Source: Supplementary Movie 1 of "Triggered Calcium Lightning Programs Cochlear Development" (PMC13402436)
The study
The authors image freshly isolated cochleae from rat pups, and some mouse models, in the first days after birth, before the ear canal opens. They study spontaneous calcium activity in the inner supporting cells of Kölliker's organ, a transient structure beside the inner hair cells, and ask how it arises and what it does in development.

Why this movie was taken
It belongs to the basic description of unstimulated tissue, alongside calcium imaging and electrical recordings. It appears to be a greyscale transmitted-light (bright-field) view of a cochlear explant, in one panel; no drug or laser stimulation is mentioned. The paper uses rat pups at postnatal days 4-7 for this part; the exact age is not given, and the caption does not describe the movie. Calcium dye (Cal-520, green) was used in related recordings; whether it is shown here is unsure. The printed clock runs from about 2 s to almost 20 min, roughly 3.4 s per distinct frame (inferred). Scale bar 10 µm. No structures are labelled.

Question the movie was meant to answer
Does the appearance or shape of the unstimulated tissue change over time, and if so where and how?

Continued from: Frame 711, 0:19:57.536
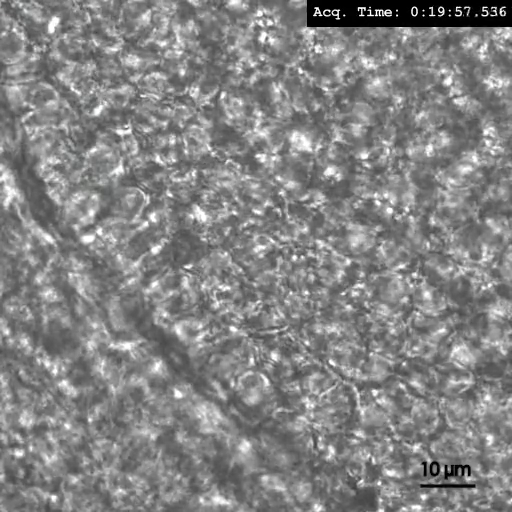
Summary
The inner supporting cells of this pre-hearing cochlea repeatedly shrank and refilled without applied stimulation. In earlier work, released ATP acts on P2RY1 receptors and frees stored calcium, which opens TMEM16A; chloride, potassium and water leave, and the potassium excites inner hair cells (PMC7015667). Here only the volume step is visible, as clefts and distorted borders, so the upstream chemistry is inferred.

The cells looked quiet until about 1:12. Four broad crenations followed. The first began at 1:19 beside the band's upper end and ran along the band as one wave at 5 to 6 µm/s. The others began centrally at about 5:05, 14:51 and 19:07 and spread both ways at very roughly 7 to 13 µm/s. Smaller events came between them: near the upper edge (2:15), near the lower band or edge (2:50, 9:44, 17:12, 18:02), in the centre (about 12:00), and from the deep broad side to the upper edge (13:10 to 13:20). Borders faded in about 30 s after 9:44, 40 to 50 s after 12:00 and a minute after 13:20, but over three and a half minutes after 5:05 and roughly two after 14:51. The last was still recovering at the end.

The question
Yes: unstimulated tissue changes shape, repeatedly and mostly reversibly, on the broad side of the smooth band, chiefly within about 10 to 45 µm of it. Cells there develop sharp borders, fringes and apparent clefts, then return to granular texture. The clearest frames are 1:19 to 1:43, 5:05 to 5:38, 9:44, 14:51 to 14:58, 18:02 and 19:07 to 19:14, with recovery by about 9:10, 10:41 and 17:12. Cells across the band change little, which argues against focus drift.

The movie answers where and when clearly, but how only partly. It suggests cell shrinkage without measuring volume, and shows neither calcium, ATP nor hair-cell activity. Its field is only about 95 µm wide, whereas volume events in mouse cochleae averaged about 7,000 µm² (PMC8871368), so broad events probably extend beyond view and some origins may lie outside it. The cell identities and the band's nature are inferred, and this is one explant.

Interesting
1. Three of four broad events began centrally, one at the upper end, and local ones recurred near the lower band. Some cells may be favoured ATP-release sites. Confidence is moderate for the central site and low to moderate for the lower one, since events are few and the field is small. Longer, wider recordings with calcium and ATP sensors could map origins and show whether they exceed chance.

2. Band-side cells reshaped later than central ones, by about 40 s after 1:19 and 5:05 and by about 10 s or less after 14:51 and 19:07. ATP may arrive late, or these cells may move water more slowly. Confidence is moderate for the delay and low for its cause. Simultaneous calcium and volume imaging, then uniform ATP application, would separate these.

3. A junction between central cells and the lower band opened into parallel lines after 14:51 and again, at the same place, after 19:07. Some contacts may be mechanically weak and channel expelled potassium. Confidence is moderate that it is the same junction and low for its effect. Membrane labelling with an extracellular dye could track individual clefts, and a potassium sensor could test their effect.

